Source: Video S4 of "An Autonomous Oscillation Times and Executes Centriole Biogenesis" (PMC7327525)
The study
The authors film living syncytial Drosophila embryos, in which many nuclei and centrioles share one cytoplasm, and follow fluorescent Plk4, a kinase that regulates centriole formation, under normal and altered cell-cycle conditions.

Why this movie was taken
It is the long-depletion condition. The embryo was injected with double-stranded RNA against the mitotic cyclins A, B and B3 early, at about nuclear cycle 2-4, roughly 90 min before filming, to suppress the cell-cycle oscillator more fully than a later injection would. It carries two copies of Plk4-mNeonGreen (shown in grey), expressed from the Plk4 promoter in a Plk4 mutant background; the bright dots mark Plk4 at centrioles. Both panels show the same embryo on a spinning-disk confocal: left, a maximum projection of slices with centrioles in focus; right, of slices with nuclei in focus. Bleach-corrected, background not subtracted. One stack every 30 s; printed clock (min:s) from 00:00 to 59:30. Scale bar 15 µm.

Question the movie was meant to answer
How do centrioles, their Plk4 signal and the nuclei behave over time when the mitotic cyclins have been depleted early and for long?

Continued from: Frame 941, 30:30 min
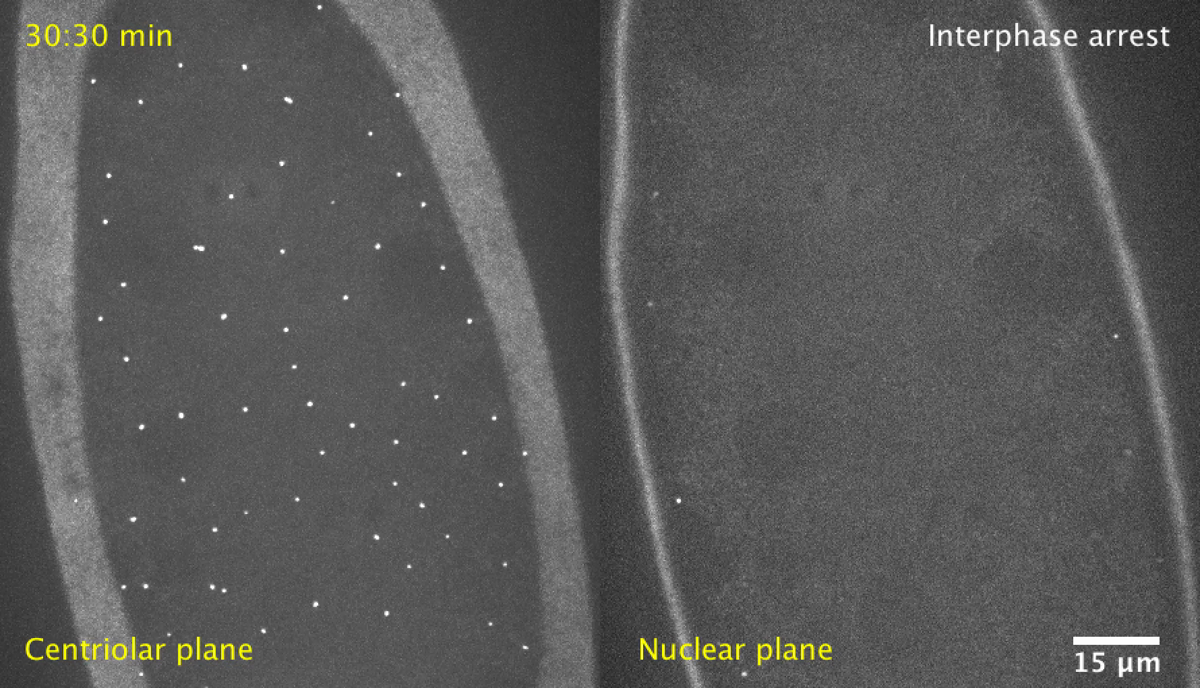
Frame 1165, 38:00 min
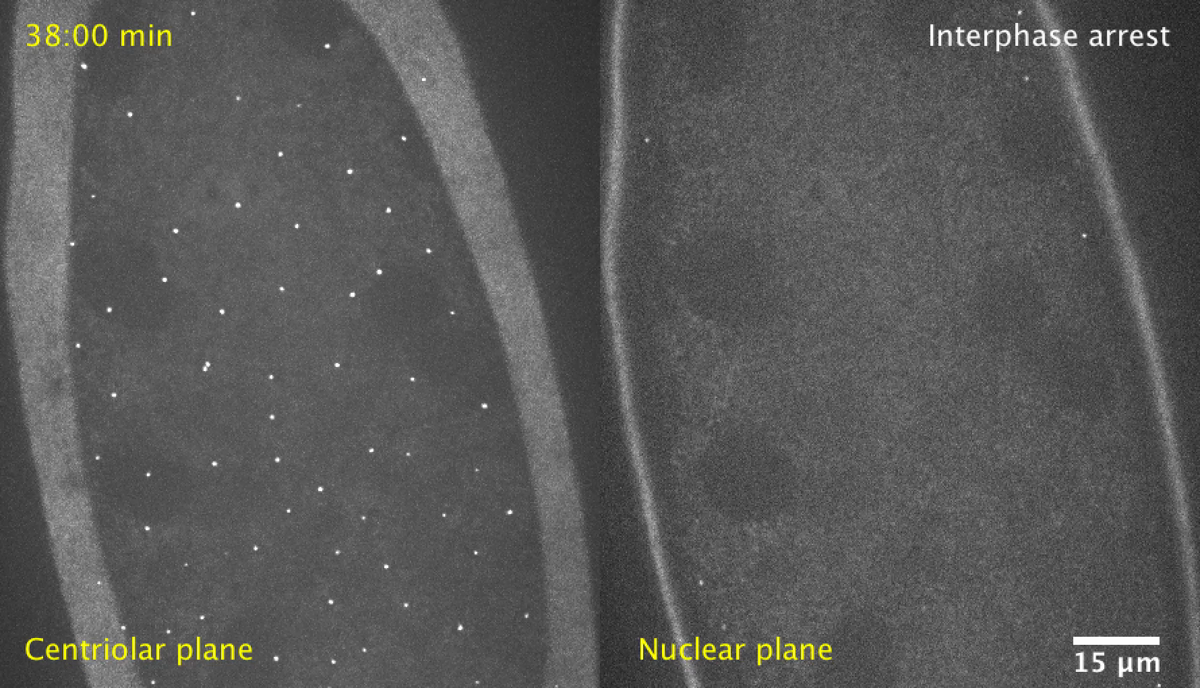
Centriole pairs are still opening on separate schedules without mitosis, and the contact-to-opening step itself takes variable time. The touching upper-left pair needs until 33:00 to reach about 3 µm, then springs to nearly 9 µm by 35:30 and slows near 11 µm. The top pair goes from under 2 to over 8 µm in the same window, then holds near 9 µm. A right-central single goes from under 1 µm at 35:30 to about 6 µm now; it left its first partner by 12:00, so this is its second split. The left-central centriole resolves into two Plk4 points that stay about 1 µm apart. It and the upper-left one were partners until about 06:00, and they start again 5–6 min apart, so even sisters keep separate but similar time. Spacing limits differ locally; asters probably push until neighbours resist.

The left-central dot's Plk4 has risen about twofold over some 12 min before resolving, and the upper-left partners dim after parting. The total stays in the mid-sixties while streaming carries centrioles 7–12 µm toward the lower end.

The round Plk4-poor bodies darken to about 15 µm across in both planes, with centrioles mostly around their edges. They are probably enlarged nuclei excluding Plk4, though yolk-rich cytoplasm remains possible without a nuclear marker.

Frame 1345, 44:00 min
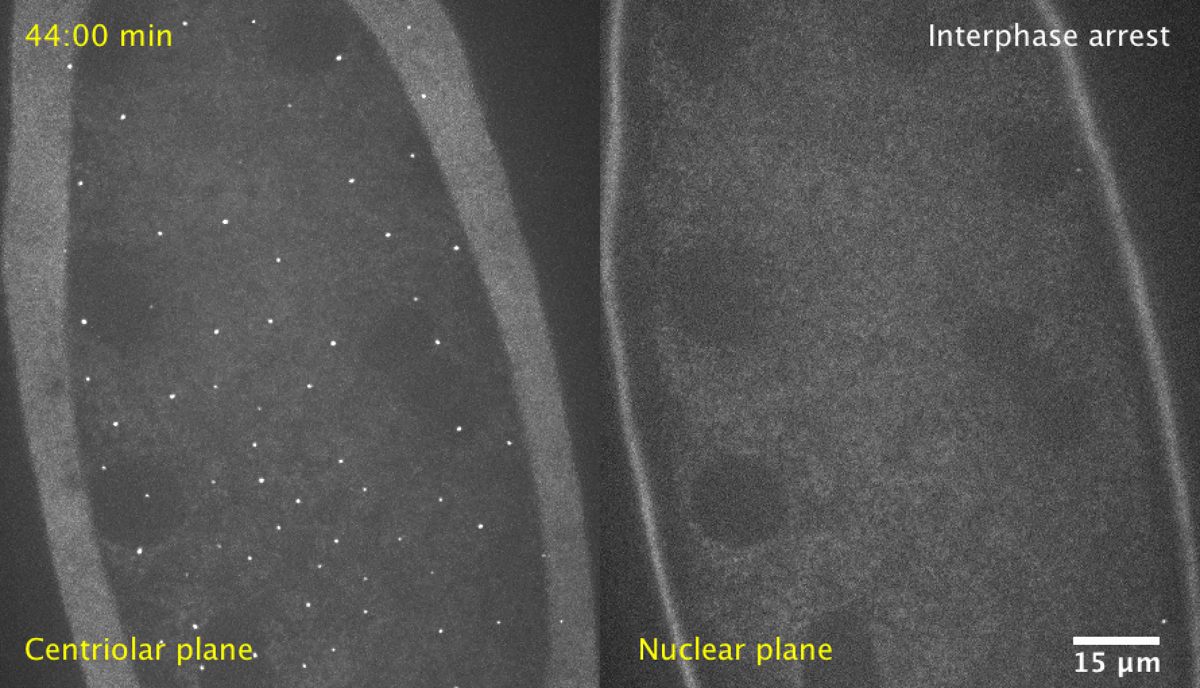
The left-central centriole pair follows the course of the others: it is about 1 µm apart at 38:00, opens to about 5.5 µm by 41:00, then widens more slowly to nearly 8 µm. This is its second separation in the movie, about 35 min after the first began. It opens while the surrounding cytoplasm drifts only a few microns, again favouring growing asters or motors over streaming. No new doublet is obvious nearby or elsewhere, and the total stays near 65, so few centrioles are starting to split in this interval after the earlier burst.

The lower-left Plk4-poor zone has become a nearly circular body, about 16 µm across with a sharp edge. That shape favours a swollen, arrested nucleus excluding Plk4 over loose yolk, though no nuclear marker confirms it. Only a handful of such bodies lie among some 65 centrioles and none divides, so centriole number is probably uncoupled from nuclear division.

The centriole crossing the upper-left zone dims abruptly after 43:00, as does one partner of the opened pair. A focus change is likelier than Plk4 loss, and no embryo-wide oscillation is evident.

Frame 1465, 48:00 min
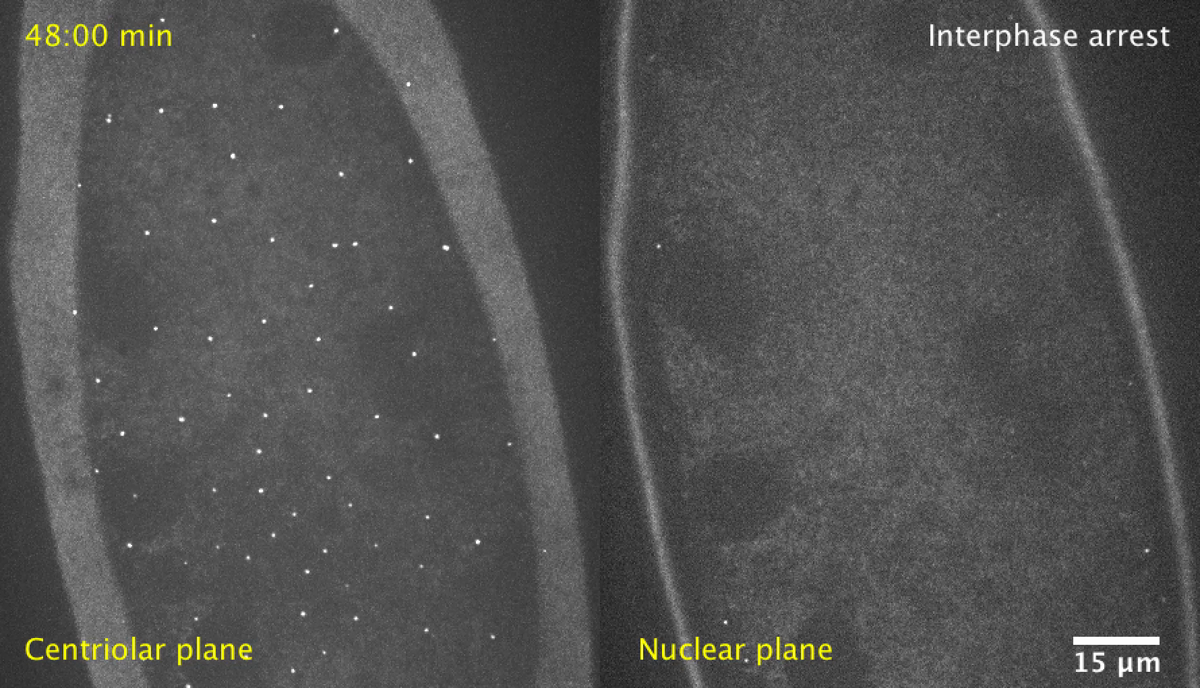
Centrioles are again splitting without any sign of mitosis, so the lull in new doublets has ended. A single centriole in the upper right-centre elongates at 46:00, shows two Plk4 points about 1 µm apart until 47:00, then opens to about 3.5 µm by 48:00. Meanwhile an upper-left single resolves into a doublet still about 1 µm apart. Both are second splits: the first of these centrioles left a partner from about 19:00 and the second from 04:00, so their intervals of about 27 and 44 min differ widely. Nearby centrioles shift only a few microns, so asters or motors probably drive the opening.

More centrioles appear in the upper left as several faint or invisible points brighten over 1–2 min. They probably rise into focus, since no splitting produces them, though local Plk4 recruitment cannot be excluded. The centriole that dimmed over the upper-left zone recovers by 45:00, which supports a focus effect rather than lasting Plk4 loss.

The lower-left Plk4-poor body stays dark but loses its crisp circular edge. If it is a nucleus, it may be tilting or sinking; it still does not divide.

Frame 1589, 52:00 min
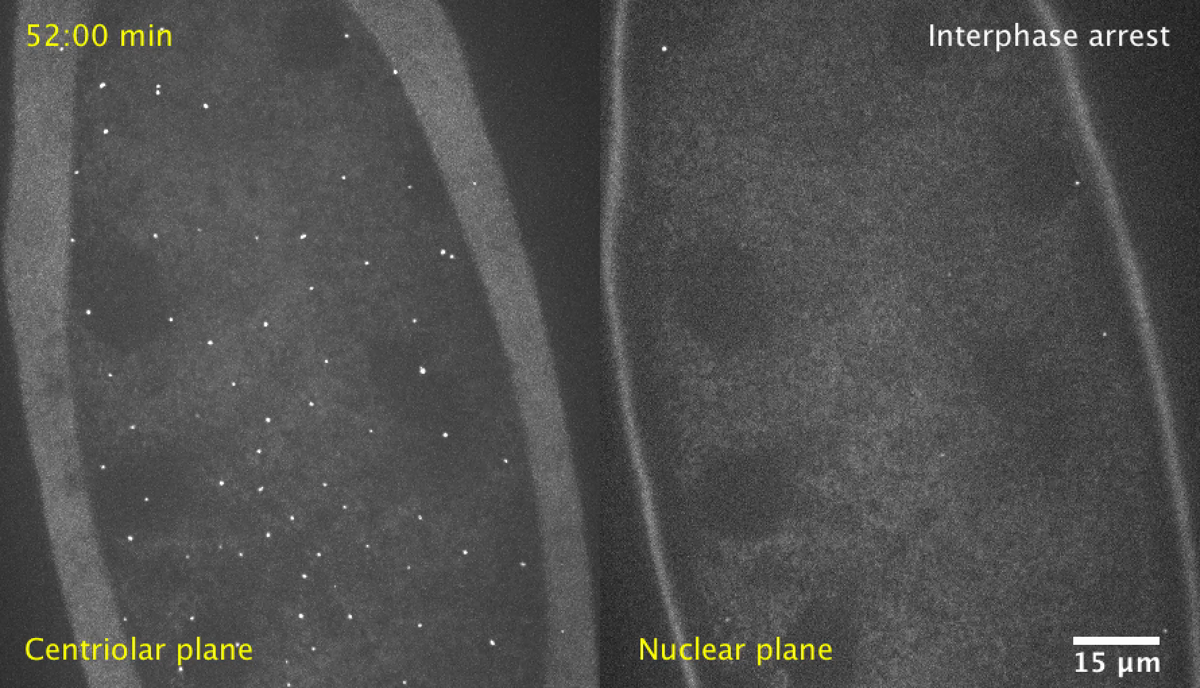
Centrioles keep disengaging one pair at a time, still without mitosis. The upper-left doublet creeps from about 1 to 2 µm by 49:00, opens quickly to about 7 µm by 50:30, then holds near 8 µm. The upper right-centre pair is already at about 8.5 µm by 49:00 and then slows. This again fits asters or motors pushing to a locally set spacing. Just beside the first pair, another single elongates around 50:00 and is now a 1 µm doublet, while a right-flank centriole resolves into two about 1.5–2 µm apart. One freshly opened partner also looks elongated; a further split within a few minutes would be far faster than the 20 min or more between the rounds already seen, so this is probably a passing shape.

Three neighbouring upper-central centrioles fade after 50:30, probably by leaving focus, though local Plk4 loss is possible. The upper-left Plk4-poor body regains a rounded edge with centrioles around its rim. That modestly supports an arrested nucleus moving in depth, and it shows no division.

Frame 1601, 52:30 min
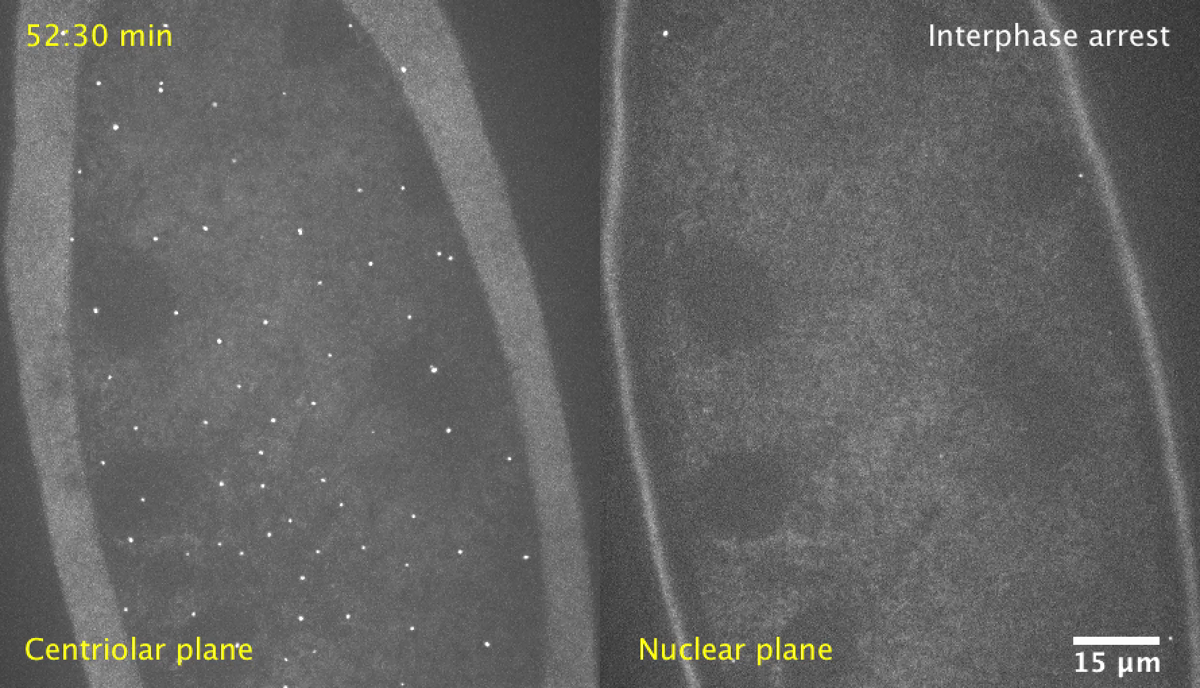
Over these 30 s the centrioles keep their individual schedules, and no nuclear division is visible. The right-flank pair opens slightly, from about 1.6 to 2 µm, while the tight upper-left doublet stays near 1 µm and the right-central one remains touching. The opened upper-left pair holds at about 8 µm. Its elongated partner now looks round, so an early further split loses support.

The whole image brightens by one uniform step, even outside the embryo, while centriole signal above background falls slightly. This is an imaging offset, not new Plk4. Against local background, one faint upper centriole and another lower on the left do regain bright Plk4, while an upper-central one dims and a few faint points emerge above it. Opposite changes among neighbours fit centrioles moving in depth better than synchronous Plk4 recruitment. Most centrioles drift only about 1 µm, yet one upper-central point apparently hops 3.6 µm toward its right neighbour, closing the gap from about 12 to 7.5 µm, so a local force or a change in depth acts there rather than shared flow. The two left Plk4-poor bodies, probably nuclei, persist without dividing.

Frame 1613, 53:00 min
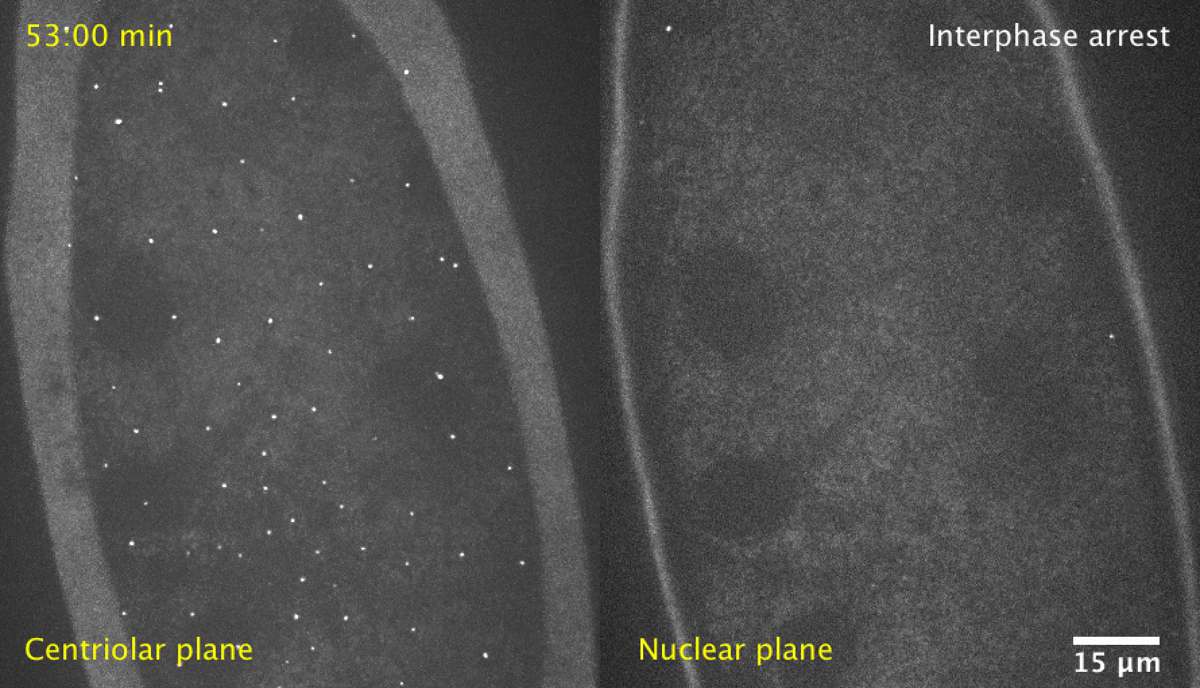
Disengaged centrioles keep separating on their own schedules, and no nucleus visibly divides. The right-flank pair opens from about 2 to 2.6 µm, so it may be entering the faster phase, while the tight upper-left doublet stays near 1 µm and the right-central one is still touching. The recently separated upper-left partner that lost its elongation at 52:30 looks elongated again. A shape that comes and goes could be a tight pair or a moving centriole tilting; two resolved Plk4 points would be needed to call it another split only minutes after the last.

The upper-central centriole that hopped toward its right neighbour moves back, to nearly 10 µm from it, and now looks dim and single, probably because it is shifting in depth. At the right flank in the nuclear plane, one Plk4 point fades as another brightens, again suggesting movement in depth rather than synchronous recruitment.

The two left Plk4-poor bodies regain rounder, clearer edges in the nuclear plane. This modestly strengthens the swollen, arrested nucleus reading, without a nuclear marker to confirm it.

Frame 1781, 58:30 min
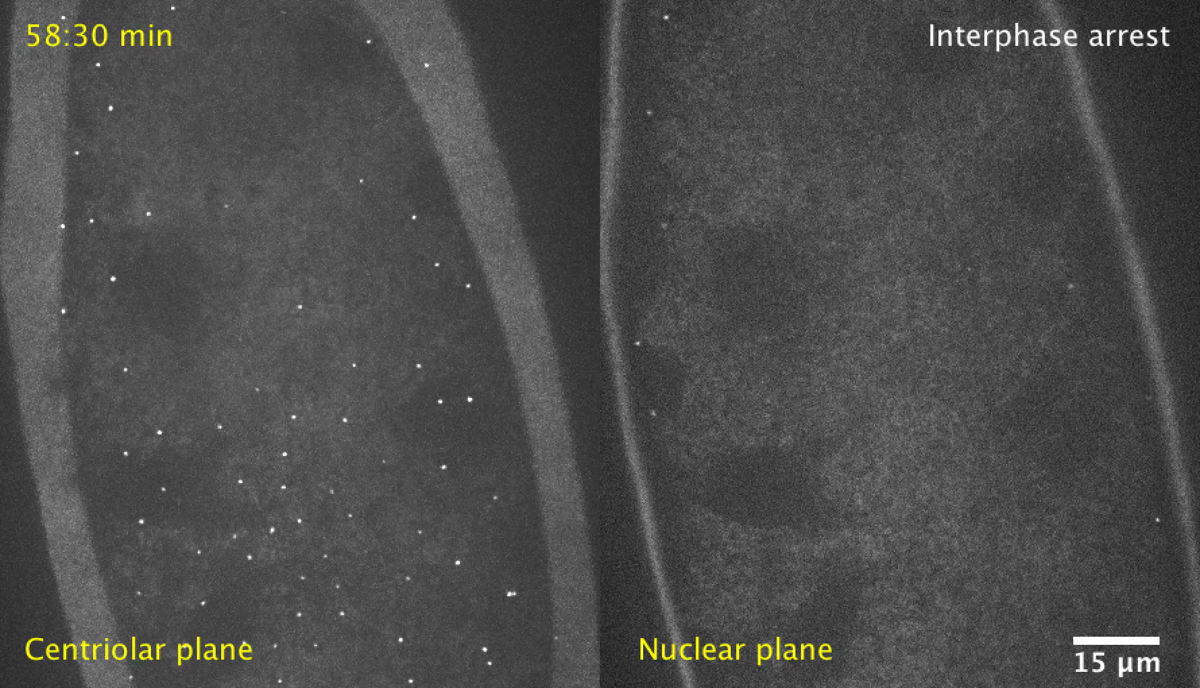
Centrioles are still disengaging and separating almost an hour into the arrest, without visible nuclear division. The tight upper-left doublet finally enters its fast phase at 53:30, opening from about 1 to 7 µm by 55:30. The right-flank pair opens from about 2.6 to 5 µm by 54:30, then wavers before reaching about 6.5 µm. The right-central pair stays tight longer, at about 1–1.5 µm until 56:00, then doubles from about 2.5 to 5 µm between 57:30 and 58:30. Near the lower right flank a bright centriole now resolves into two Plk4 points about 1 µm apart. The slow-then-fast course with staggered starts again fits local microtubule forces.

Fewer centrioles are visible in the upper centre, while several Plk4 points appear along the left flank in the nuclear plane; flow and depth changes probably explain this redistribution better than Plk4 loss. The elongated upper-left partner never shows two points, so it probably did not split again.

The lower-left Plk4-poor body flattens to over 20 µm wide, while the upper-left one keeps a dark profile about 20 µm across with a softer edge. Two adjoining bodies near the right flank now read as one. Deforming nuclei would fit, but yolk-rich cytoplasm is not excluded, and none divides.

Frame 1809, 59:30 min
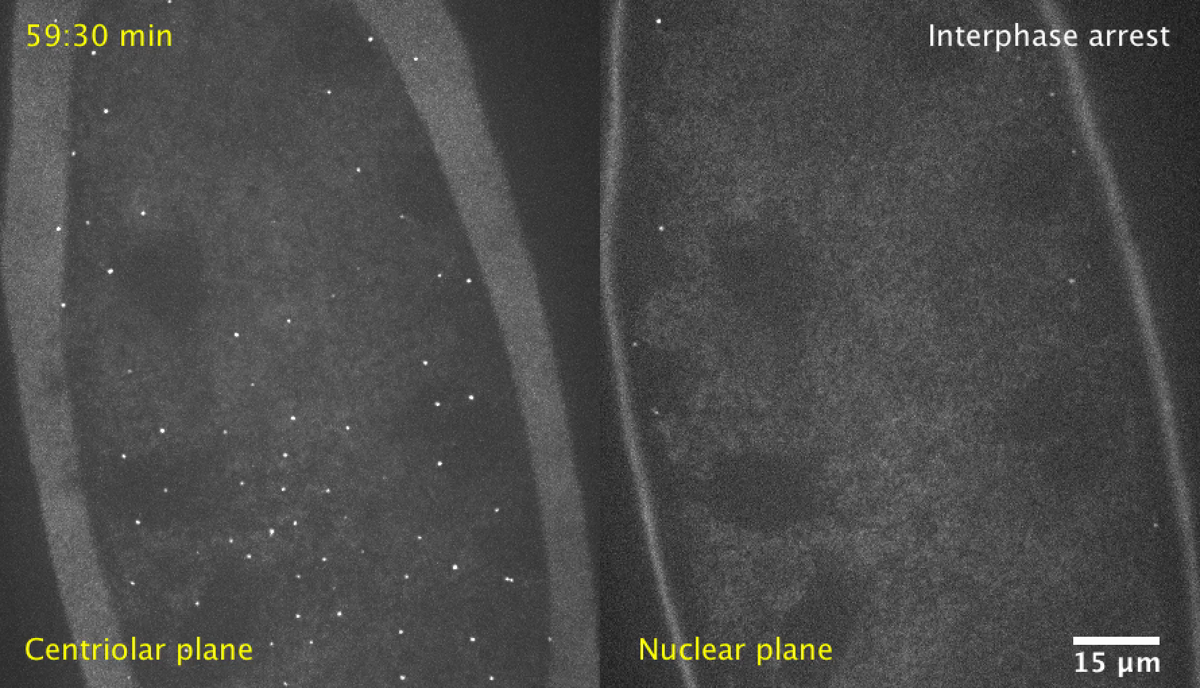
Centriole pairs are still separating when the movie ends, without visible nuclear division. A tight pair at the lower right springs from about 2.5 to 7.5 µm in one minute, its partners moving in opposite directions, which streaming would not readily produce. The right-central pair slows after 59:00 near 6 µm, the right-flank pair falls back from about 6.5 to 5.3 µm, and the doublet below it stays near 1 µm. Preferred spacing is therefore a loose balance of probable aster forces and flow.

One centriole brightens near the centre, too far from others to be a new split, while others nearby fade, so depth changes still affect counts.

Plk4 persists on the centrioles, with no embryo-wide disappearance like that at each mitosis in a cycling embryo. At least ten centrioles have by now separated from a partner and later split again, mostly 20–35 min apart and not in step, so duplication very probably continues despite cyclin depletion. The new daughters themselves are not marked. The upper-left Plk4-poor body keeps its rounded outline and the lower one stays flattened; they are probably arrested nuclei, still undivided.

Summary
In a normal syncytial fly embryo, Cdk–cyclin cycles drive near-synchronous nuclear divisions, and Plk4 starts one daughter on each centriole per cycle. Here, with mitotic cyclins depleted early, no nucleus visibly divides in an hour, yet Plk4-positive centrioles keep disengaging and moving apart. About 30 points are visible at 00:00, some 50 by 05:00 and about 65 from 25:30. The count then stays near 65–74, as splitting continues while centrioles leave and enter focus.

Pairs start at different times but often follow one course: a tight stage near 1 µm, rapid opening, then a hold at about 6–11 µm. Growing asters or motors probably drive this, while streaming displaces the whole population and reverses at about 07:00. From about 20:00–25:00, round Plk4-poor bodies appear in the nuclear plane and reach 15–20 µm. They are probably swollen, arrested nuclei, since nuclei in the later-injected embryo of the same study look alike. By 59:30 centrioles are sparse in the upper centre and denser below, probably through flow and depth changes.

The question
The movie answers it largely. At least ten centrioles separate from a partner and later split again, most 20–35 min after the first split (for example 00:30 then 23:30, 03:00 then 26:00, 01:00 then 35:30). A separated partner should need a new daughter before it can split, so duplication very probably continues without nuclear division, although no marker shows the daughters. Other work also found centrosomes still replicating after cyclin RNAi stopped nuclei (PMC7608951).

Plk4 never vanishes from the population as it does at each mitosis in the cycling embryo. Individually, a dot's Plk4 rises about 1.7-fold over some 10 min before it resolves, then returns towards its earlier level as partners part. Averaging over unsynchronised splits makes focus an unlikely cause. Part of the rise is probably a second Plk4 site too close to resolve, so this fits a centriole-level Plk4 cycle without proving it. A slow collective rise to about 21:00 and later fall also occurs, which focus or bleach correction could shape. Residual Cdk activity cannot be excluded here.

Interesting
1. Centriole pairs linger close together, then spring apart and plateau (15:30–18:00, 33:00–35:30). Isolated asters in explants of arrested embryos behave similarly, repelling poorly below about 3 µm (PMC10911390), so repulsion may be enough without loss of a linker. I am confident of the pattern, less so of the cause. Microtubule and centriole markers, with colchicine or kinesin-5 inhibition, would test it.

2. Splits are staggered but loosely clustered: many at 00:00–06:00, few until 18:00, many at 19:30–30:30, then a lull before 46:00. Two sisters from one split start again at 30:00 and 35:30. Each centriole may carry its own timer that drifts out of step after a shared start; weak coupling is the alternative. Comparing sister with non-sister intervals, against shuffled data, would separate them.

3. Streaming stalls, resumes and reverses during arrest, so some cytoplasmic flow probably does not need mitotic cycling. Chaotic cytoplasmic movements were also reported in other cyclin-depleted embryos (PMC7608951). Their source here is unknown; cortical contraction beyond the view or injection damage could drive them. Myosin imaging, Rho-kinase inhibition and control-injected embryos would separate these. A nuclear-envelope or histone marker would confirm whether the dark bodies are nuclei.

